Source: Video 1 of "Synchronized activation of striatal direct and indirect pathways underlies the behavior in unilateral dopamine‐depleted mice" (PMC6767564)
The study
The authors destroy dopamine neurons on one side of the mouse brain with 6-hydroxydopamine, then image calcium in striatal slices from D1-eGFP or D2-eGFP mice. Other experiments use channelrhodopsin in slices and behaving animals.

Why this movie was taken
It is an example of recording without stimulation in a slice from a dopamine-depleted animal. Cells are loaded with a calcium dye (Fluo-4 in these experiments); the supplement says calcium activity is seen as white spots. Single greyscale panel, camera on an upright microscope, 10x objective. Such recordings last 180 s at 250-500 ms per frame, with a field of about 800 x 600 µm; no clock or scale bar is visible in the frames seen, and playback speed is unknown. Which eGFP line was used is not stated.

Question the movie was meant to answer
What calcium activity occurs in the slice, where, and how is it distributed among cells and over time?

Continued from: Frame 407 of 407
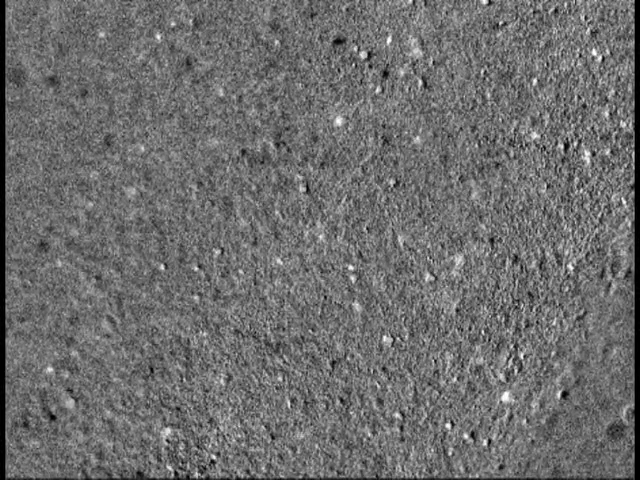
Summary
Striatal tissue is mostly GABAergic projection neurons that rest strongly hyperpolarised and fire when excitatory input lifts them. Firing admits calcium through voltage-gated channels, Fluo-4 brightens, and extrusion and uptake into stores then dim the signal. Striatal neurons and astrocytes can also raise calcium slowly by mGluR5-driven store release without spikes (PMC3893197), so a bright cell is not proof of firing.

The recording starts at frame 149, whose blank image is probably the subtraction reference, not silence. From then on scattered cells brightened on their own schedules, usually about 3 to 12 clear ones at a time. Activity thinned near frames 275-284 and, less, near 383-387, and resumed at separate sites. Compact episodes lasted a median of about 11 frames, with a few plateaus beyond thirty. The clearest broad patches were not slower than compact cells; they may be astrocytes, dendrites or neuropil. No wave linked the compact cells. Dark sites that briefly returned to background are probably cells active at the reference that became active again.

Bright-dark texture grew steadily throughout, most on the right, so the ever-brightening lower-right spot and the tiny point probably reflect tissue movement. Elapsed seconds cannot be read from the frames; if they span one 180 s recording, each is about 0.7 s.

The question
The movie answers much of it. Without stimulation, calcium activity is sparse, spread across the whole field and asynchronous. The active set turns over repeatedly, yet largely draws on the same places: of 162 clear episodes, 104 fell where another, separate episode occurred, against about 9 expected for random positions. The onsets were no more clustered in time than shuffled ones, although that test would miss bursts of fewer than about eight cells.

In other work, dopamine-depleted striatal slices show profuse activity with significant synchrony, mostly from one recurring pool of neurons (PMC3818482). The recurrence here resembles that, but the synchrony is not evident in this single movie.

Cell identity remains open: no eGFP map is shown, and Fluo-4 does not separate D1 cells, D2 cells, interneurons and glia. Tissue movement and the fixed reference prevent a reliable count of active cells or resting calcium. Without a control slice, the movie cannot show what dopamine loss contributes.

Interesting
1. *Many cells repeat their episodes.* One central cell is active five times (starting near frames 160, 220, 256, 328 and 376), and the elongated cell that opens the recording returns near 293, 343 and 396. This could be a preferred subset that bursts recurrently, or cells with store-driven oscillations. Confidence is high that sites recur and moderate that each is one cell. Cell-attached recording during imaging, with tetrodotoxin, glutamate-receptor blockers and an mGluR5 blocker in turn, would separate the causes.

2. *Diffuse patches and compact cells can part company.* At frames 375-387 a patch outlasts its neighbouring cell by about ten frames, and the upper-central cell fires with a large patch at 294 but without one near 176 and at 407. Astrocytes beside neurons would explain this. Confidence is low to moderate. An astrocyte-specific calcium indicator would test it.

3. *Neighbours that light together may do so by chance.* Close pairs such as those at frames 242 and 334 look coordinated, but nearby near-simultaneous onsets were no more frequent than after shuffling (28 pairs against about 31 expected within roughly 100 µm). Confidence is moderate for one short movie. Longer recordings and paired recordings, compared with control slices, would show whether weak local coupling exists.

